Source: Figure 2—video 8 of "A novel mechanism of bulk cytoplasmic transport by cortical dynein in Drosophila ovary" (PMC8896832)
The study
The authors film living Drosophila egg chambers to study how the oocyte is supplied by its sister nurse cells, which are joined to it by cytoplasmic bridges called ring canals, and what the motor dynein and microtubules do in this.

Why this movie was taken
It is part of the description of organelle behaviour at a nurse cell-oocyte ring canal, with two organelle types imaged in the same sample. It shows a stage 9 egg chamber, dissected into halocarbon oil and filmed by spinning disk confocal; no knockdown is stated. Magenta: mitochondria (Mito-MoxMaple3, not photoconverted) and also the ring canal (GFP-Pav), so these two share a colour. Cyan: Golgi units (RFP-Golgi). The labels do not say which side is nurse cell and which is oocyte. A clock in seconds is printed; the last frame reads 300 sec. The frame interval is not stated. The caption gives a scale bar of 50 µm; none is visible in the last frame.

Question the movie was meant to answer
How do mitochondria and Golgi units behave in and around a nurse cell-oocyte ring canal, and how do the two compare?

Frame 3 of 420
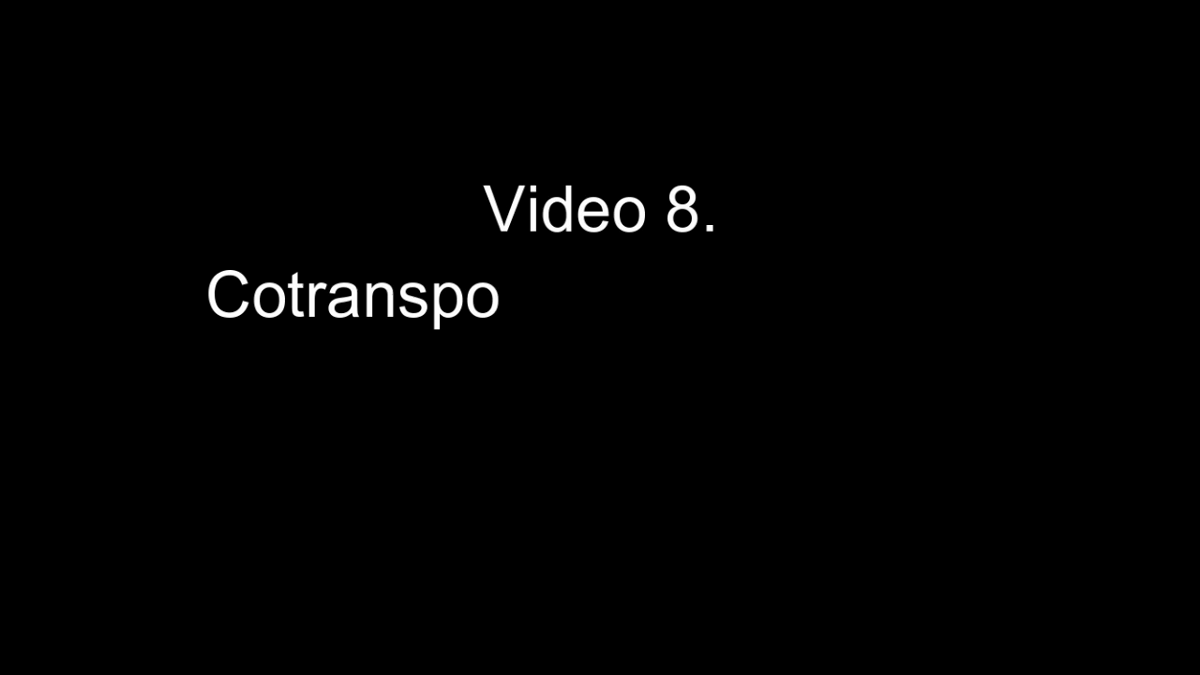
In a Drosophila egg chamber, fifteen nurse cells make cytoplasm for one oocyte, and all sixteen sisters stay joined by ring canals, the stabilised remnants of incomplete cell divisions. At stage 9, well before the nurse cells contract and dump their contents, the oocyte is already growing on what arrives through these bridges. In this sample GFP-Pav, a kinesin-6 retained from the cytokinetic midbody, marks the ring canal, Mito-MoxMaple3 marks mitochondria, and RFP-Golgi marks the scattered small stacks that serve as the fly Golgi.

Earlier work shows that dynein and microtubules are needed to supply the oocyte. How dynein moves large organelles is less obvious. It might haul each one along a microtubule, in which case mitochondria and Golgi units could differ in speed, pausing and direction. Or motor activity might set the whole cytoplasm flowing, in which case unlike organelles should pass the canal together at similar speeds. Filming both at one canal can help separate these, though matched motion alone would not exclude shared tracks and motors.

No cells are visible yet: the frame is a half-typed title, "Cotranspo…", which announces the authors' reading and is not evidence. The state of the canal, and which side is the oocyte, remain unknown.

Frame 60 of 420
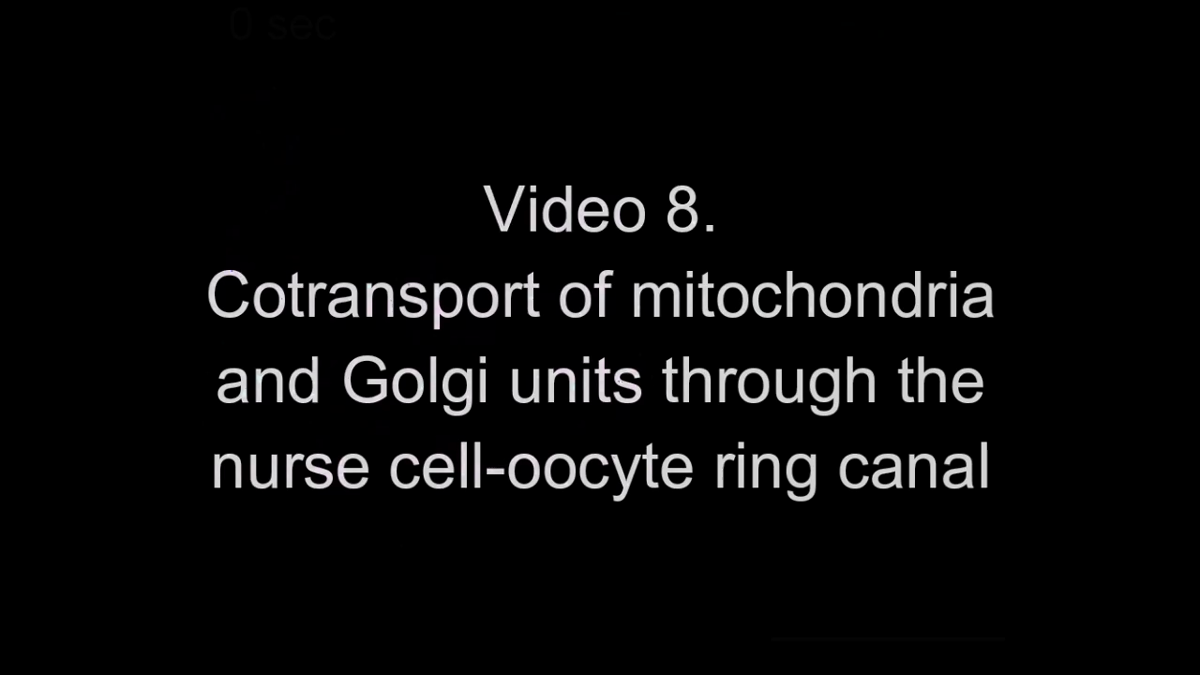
The egg chamber has not yet given any readable evidence. The title is just fading into the recording at 0 sec, and no mitochondrion, Golgi unit or canal rim can be made out, so nothing can be said about movement or about which side is the oocyte. The completed title claims "cotransport" through the canal, which is the authors' conclusion and still has to be tested against the organelles.

The pairing is informative because, in other cells, mitochondria and Golgi membranes recruit motors through largely different adaptors: Miro and Milton for mitochondria, and BicD-type and golgin-linked proteins for Golgi. If each organelle were hauled by its own motors, their runs and pauses would probably differ. If the cytoplasm carries them, neighbours of both kinds should start, slow and cross together. Once the tissue appears, the motion to compare is that of adjacent organelles inside the canal.

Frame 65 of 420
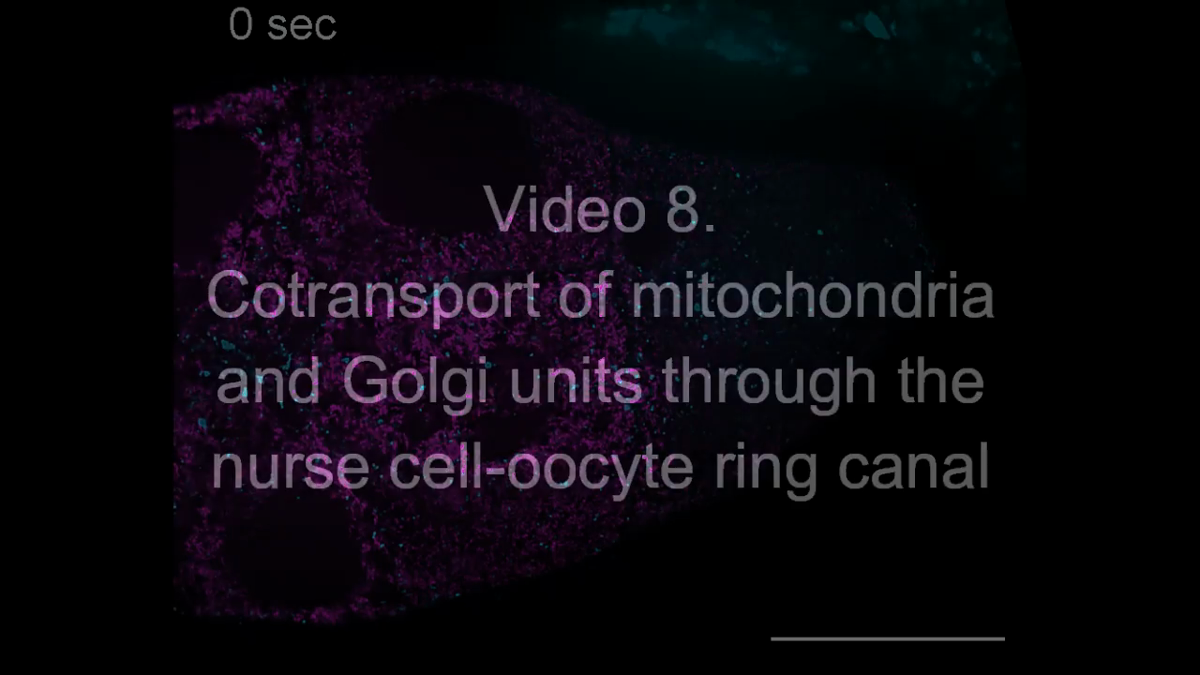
The egg chamber's anatomy is now readable and probably settles which side is which. The nurse cells hold dense mitochondria packed around large unlabelled voids. These are almost certainly their nuclei, which other work shows become highly polyploid to support bulk synthesis; at roughly 30 µm across by the 50 µm bar, they fit that. Golgi units lie scattered as small separate bodies among the mitochondria, as expected for fly cells, which lack a single Golgi ribbon.

Beyond the last nurse cells, the chamber continues into a compartment with sparse Golgi units and much weaker mitochondrial signal, probably the oocyte. Its dimness need not mean fewer mitochondria, since depth, focus or reporter level could also lower the signal.

The clock still reads 0 sec and the tissue is only fading in, so its brightening is not biological. No transport can be judged, and no GFP-Pav rim is yet distinguishable from the mitochondria sharing its channel.

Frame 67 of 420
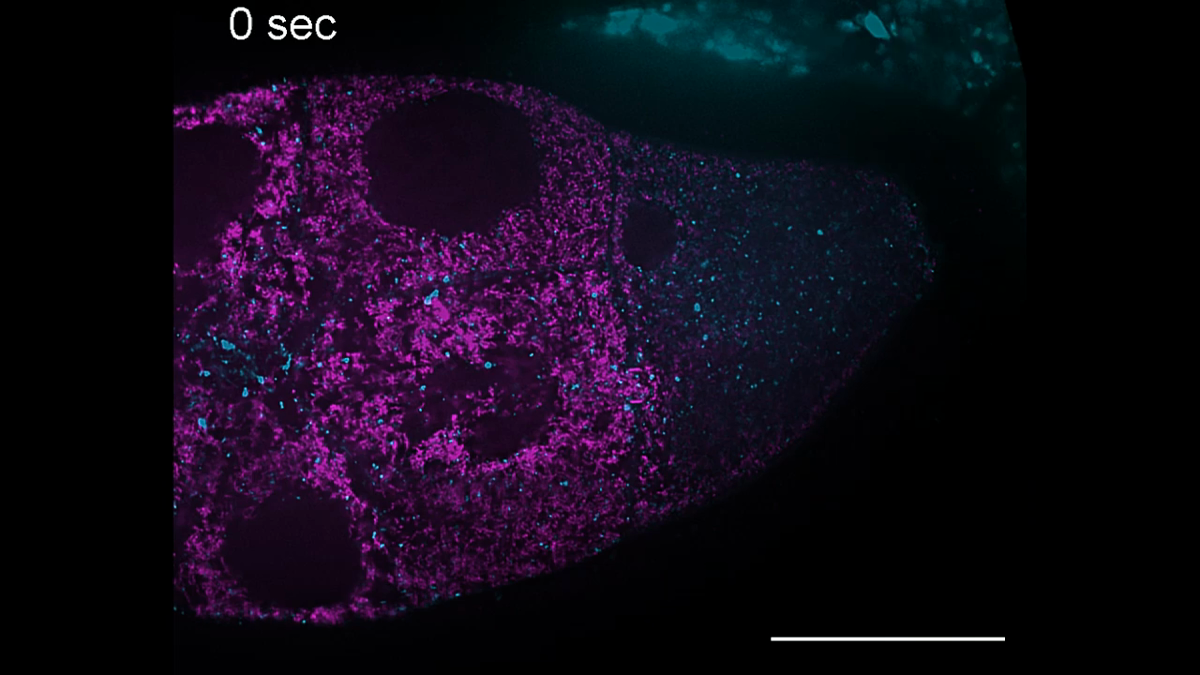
The oocyte can now be identified with confidence. Next to the nurse-cell boundary, at one corner of the compartment, lies a single void about 12 µm across, far smaller than the polyploid nurse-cell nuclei. It is almost certainly the oocyte nucleus, which by stage 9 is known to sit in the anterodorsal corner. Nurse cells therefore lie anterior.

Farther along that boundary, two short parallel marks nearly 7 µm apart, with Golgi units beside them, are probably the GFP-Pav rim of a ring canal cut lengthwise; mitochondria bunched at the opening close them into a ring-like outline. Mitochondria are dense on the nurse-cell side and extend into the adjacent oocyte cytoplasm, as expected if they enter here, but a still pattern cannot show direction.

My earlier "sparse" undersold the oocyte's Golgi units, which are numerous. Because they are sharp, poor focus alone is unlikely to explain the dim mitochondria, though depth may dim that shorter-wavelength signal more. The clock is still at 0 sec, so no transport has been shown.

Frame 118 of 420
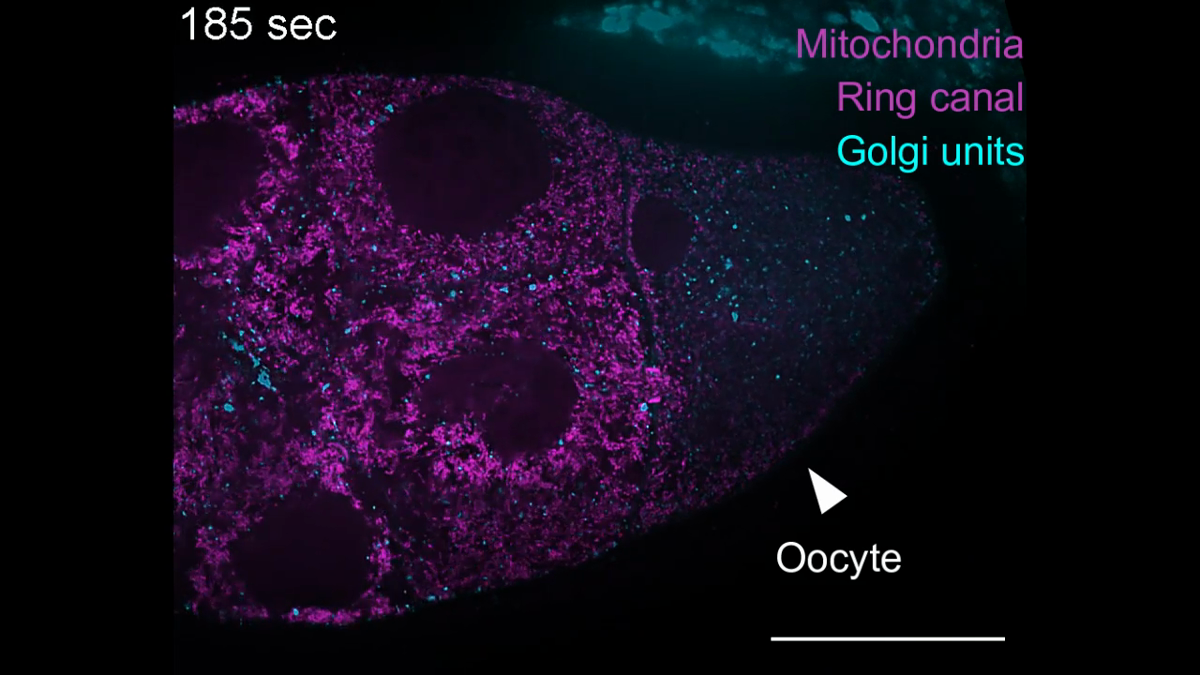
The nurse-cell cytoplasm is moving in bulk, rearranging within tens of seconds. In the nurse cell beside the canal, mitochondrial clumps spread and re-form, and a conspicuous Golgi cluster far anterior to the canal dims from 35 sec and is gone from its place by about 95 sec. Another Golgi group farther anterior persists but changes shape, so local mobility varies. Dynein acting on microtubules could drive this stirring, but the motion alone does not identify the motor.

Part of the change is probably drift: the canal itself shifts almost 4 µm toward the oocyte, and both the oocyte nucleus and the nurse-cell nucleus near the canal show larger outlines.

The label confirms the oocyte. The GFP-Pav rim, cut into two bars, frames an opening about 6 µm wide. Between 30 and 45 sec a small Golgi unit passes from mid-canal to its oocyte end, about 2 µm at 0.14 µm/sec, among mitochondria. A mitochondria-poor pocket with a Golgi unit inside then creeps from the nurse-cell side into the opening by about 115 sec. Both organelles therefore move through the canal toward the oocyte.

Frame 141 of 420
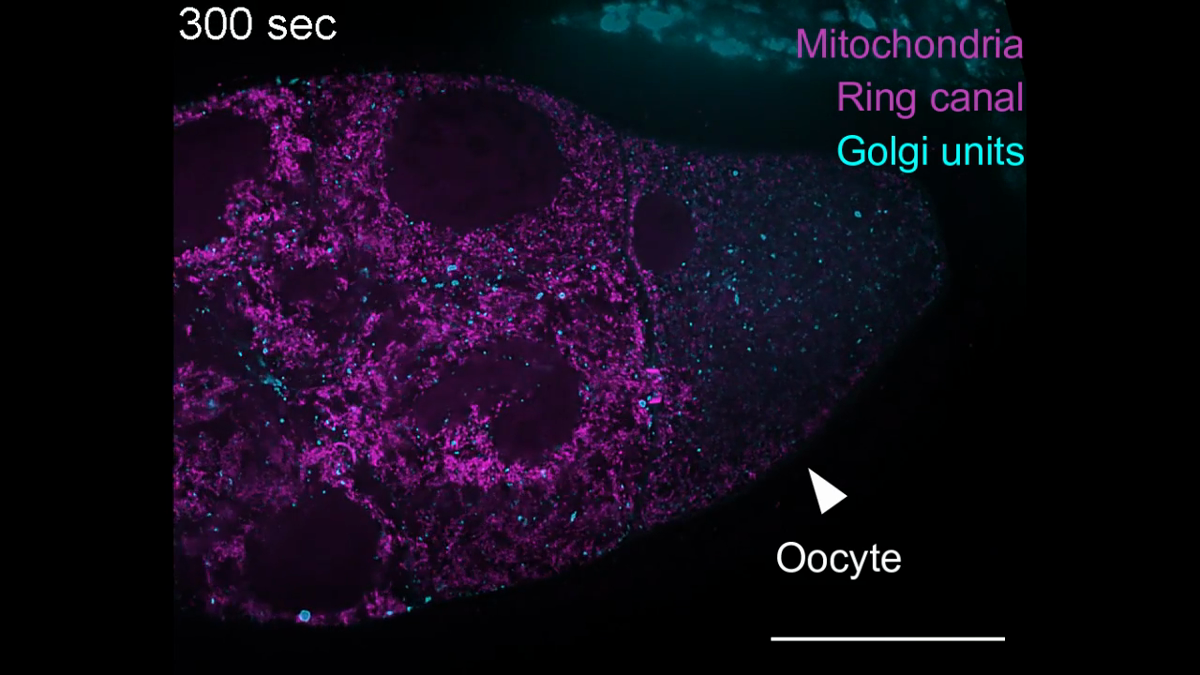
The nurse-cell cytoplasm keeps churning while the canal that feeds the oocyte holds its place and passes organelles. From 185 to 300 sec the two GFP-Pav bars stay put, and the large hollow Golgi unit beside one of them is present throughout, so it is held rather than replaced. Meanwhile small Golgi units enter the opening: between 245 and 275 sec one travels about 4 µm from the nurse-cell side to just past mid-canal, at roughly 0.13 µm/sec, with another a little ahead of it. A mitochondrial clump just inside the oocyte moves deeper over the same period.

Farther anterior, mitochondrial clumps break up and re-form, and a mitochondria-poor patch has opened by 240 sec. It may be displaced cytoplasm or the top of a deeper nucleus, since the nurse-cell nucleus near the canal also changes outline. Along that cell's upper margin, larger Golgi units gather among the mitochondria, while the anterior Golgi group only frays.

Both organelles move oocyte-ward at the canal, which supports cotransport, but the held Golgi unit shows that not everything nearby is carried.

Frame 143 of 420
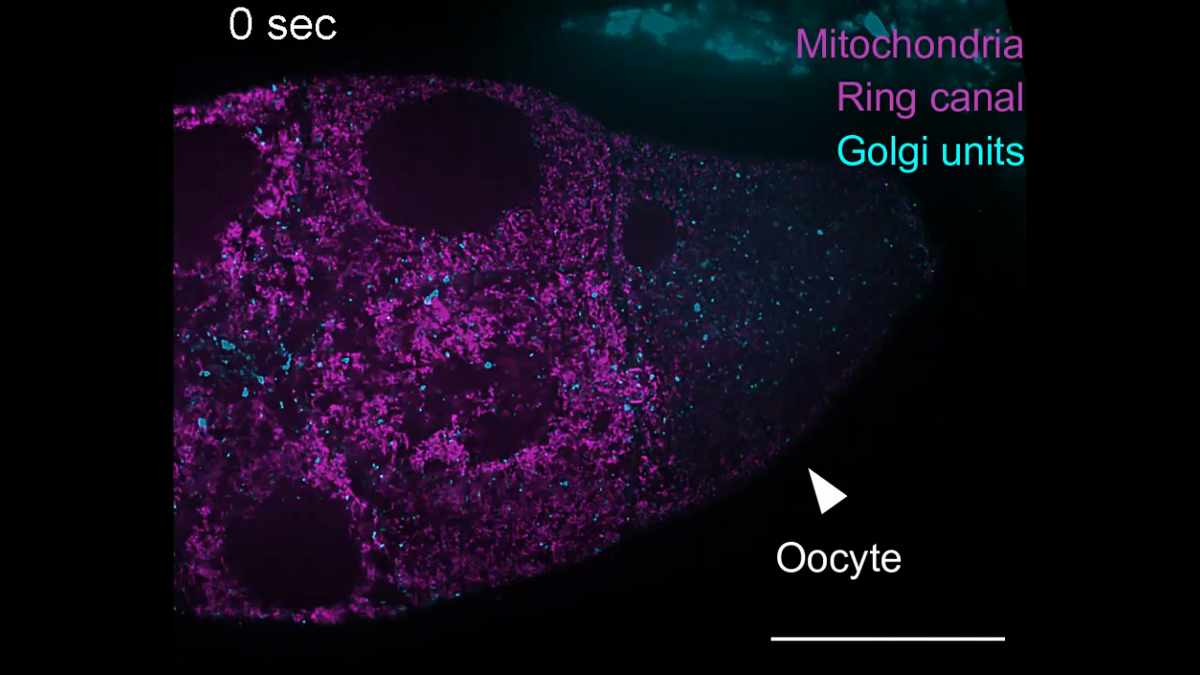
The recording has restarted, with its clock back at 0 sec, so the egg chamber did not jump and nothing here happened in two frames. Read in true order, the pair shows the net change over 300 sec. The oocyte and nurse-cell nuclei, the canal and the posterior end all shift about 2–5 µm posteriorly, so much of this is drift of the whole chamber.

The GFP-Pav rim is two parallel bars at both times, about 6.8 µm apart, but the bars become thicker, and the nurse-cell nucleus beside them goes from a small, partly covered void to a larger one. Both suggest a changed optical section, making a deeper nucleus the likelier source of much of the mitochondria-poor area there.

Drift alone does not easily explain the nurse-cell cytoplasm: an elongated Golgi cluster abutting a dense mitochondrial clump is lost as the clump loosens, whereas the anterior Golgi group persists. This fits local mixing, but endpoints cannot show cotransport.

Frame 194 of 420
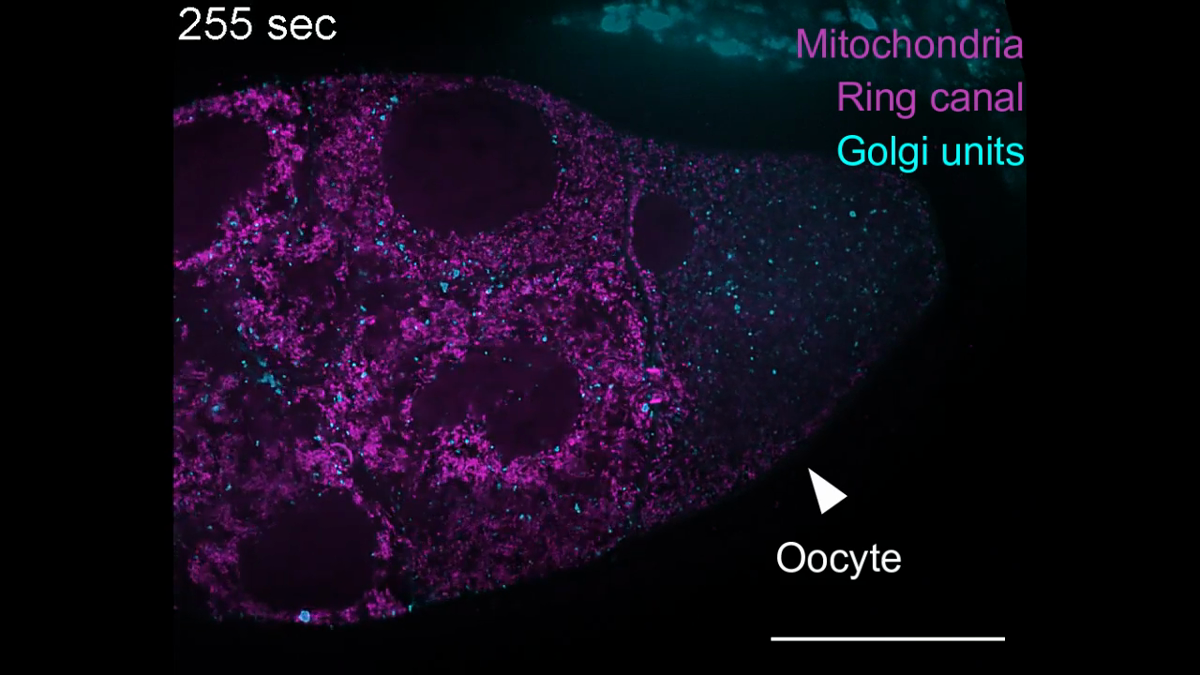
The nurse cell supplying the oocyte mixes its organelles quickly, and this replay shows the sequence. Its elongated Golgi cluster shrinks by 40 sec and is gone from its place by about 90 sec, when the mitochondrial clump beside it is drawn into streaks. The clump has loosened by 170 sec, and separate Golgi units occupy that cell's upper margin. Streaking suggests shear by moving cytoplasm, though mitochondria aligned on microtubules could look similar. The neighbouring nurse cell keeps finely dispersed mitochondria throughout, but near the oocyte its pattern is replaced about as fast, so dispersal need not mean less mixing.

From about 170 sec a curved outline appears deeper in the nurse-cell cluster, probably a second GFP-Pav canal joining two nurse cells. It most likely came into focus, since the neighbouring nucleus widens gradually too.

At the oocyte canal, a large Golgi unit stays beside one bar, conspicuous from 130 sec, so it is probably held there. Smaller units do move: one crosses from mid-canal to the oocyte end at 30–45 sec, and others are entering with mitochondria at 255 sec.

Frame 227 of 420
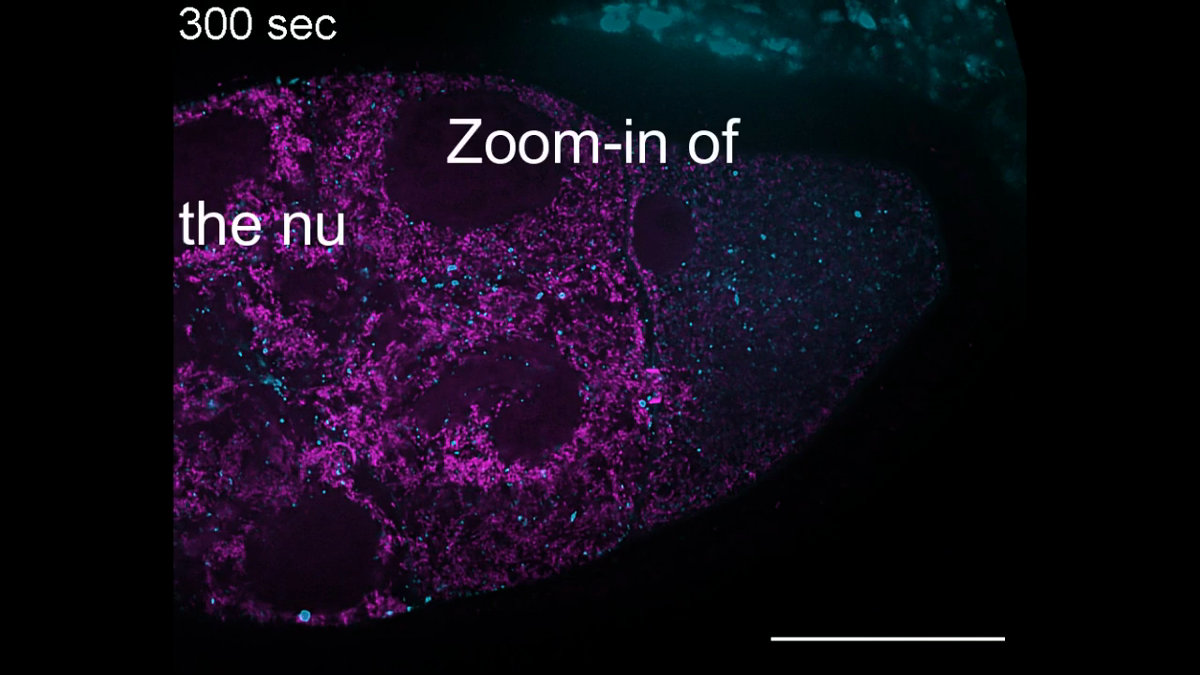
The nurse cell feeding the oocyte keeps rearranging its cytoplasm up to 300 sec, after which the recording is held still, so the later stillness is not a biological pause. Between 255 and 300 sec its mitochondrial clumps near the oocyte boundary change shape around a mitochondria-poor patch, and Golgi units take up new positions along its upper margin, some closer to the oocyte.

The large void beside the canal is now crossed by a curved row of mitochondria and a few Golgi units. It is probably a lobed or grooved nucleus sectioned near its surface, with cytoplasm lying in the fold.

At the canal, the large hollow Golgi unit stays beside the same GFP-Pav bar throughout. Past it, a small unit moves from the nurse-cell mouth to just beyond mid-canal between 255 and 275 sec, then fades from focus. A second, bright unit leaves its place about 9 µm upstream after 270 sec and lies against the rim by 285 sec, at about 0.5 µm/sec. Drift along with the cytoplasm and faster separate runs may therefore both deliver Golgi units.

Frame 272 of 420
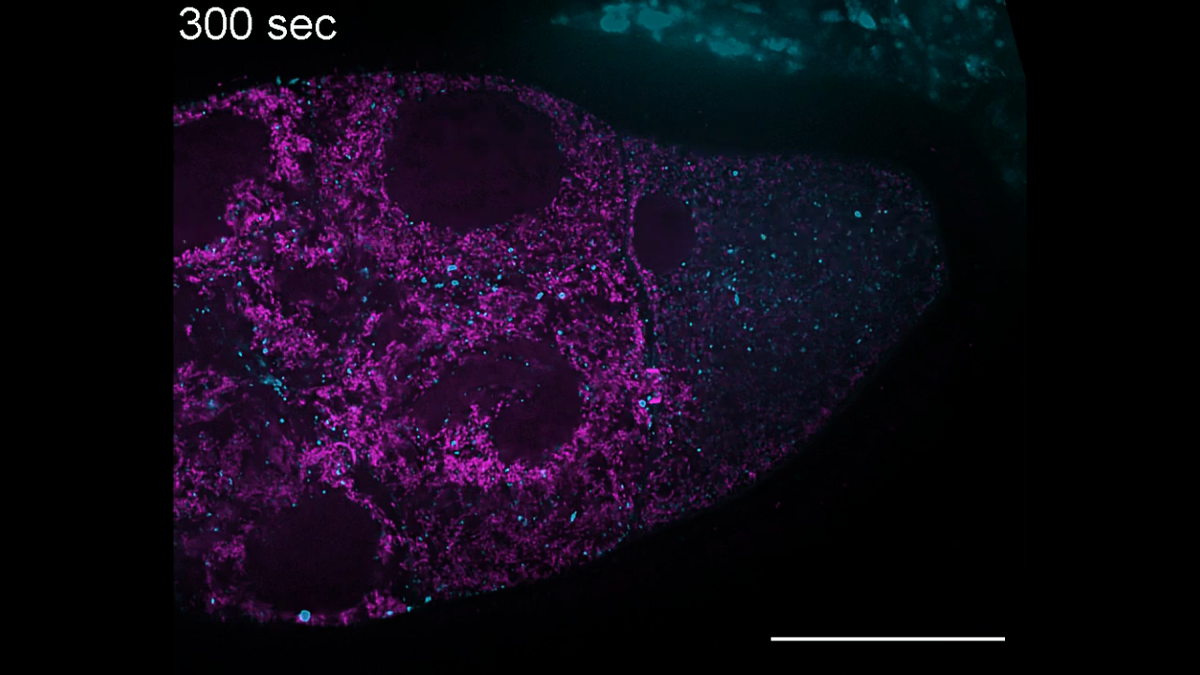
The egg chamber shows no new behaviour here: the clock stays at 300 sec and every organelle keeps its place, because the recording is held. The authors' highlight is centred on the two opposed marks at the nurse cell-oocyte boundary, which supports reading them as the GFP-Pav rim of the canal cut across.

The still does show the geometry that transport has to work with. The opening is about 6 µm wide, and the bright Golgi unit, under 2 µm across, sits on the nurse-cell side of one rim mark, so it should fit through easily and its lingering is more likely due to tethering or slow flow at the edge than to blockage, particularly as smaller units have been passing. On the oocyte side, mitochondria are denser just beyond the canal than deeper in the oocyte, which fits entry here followed by dispersal, though local retention could give the same pattern.

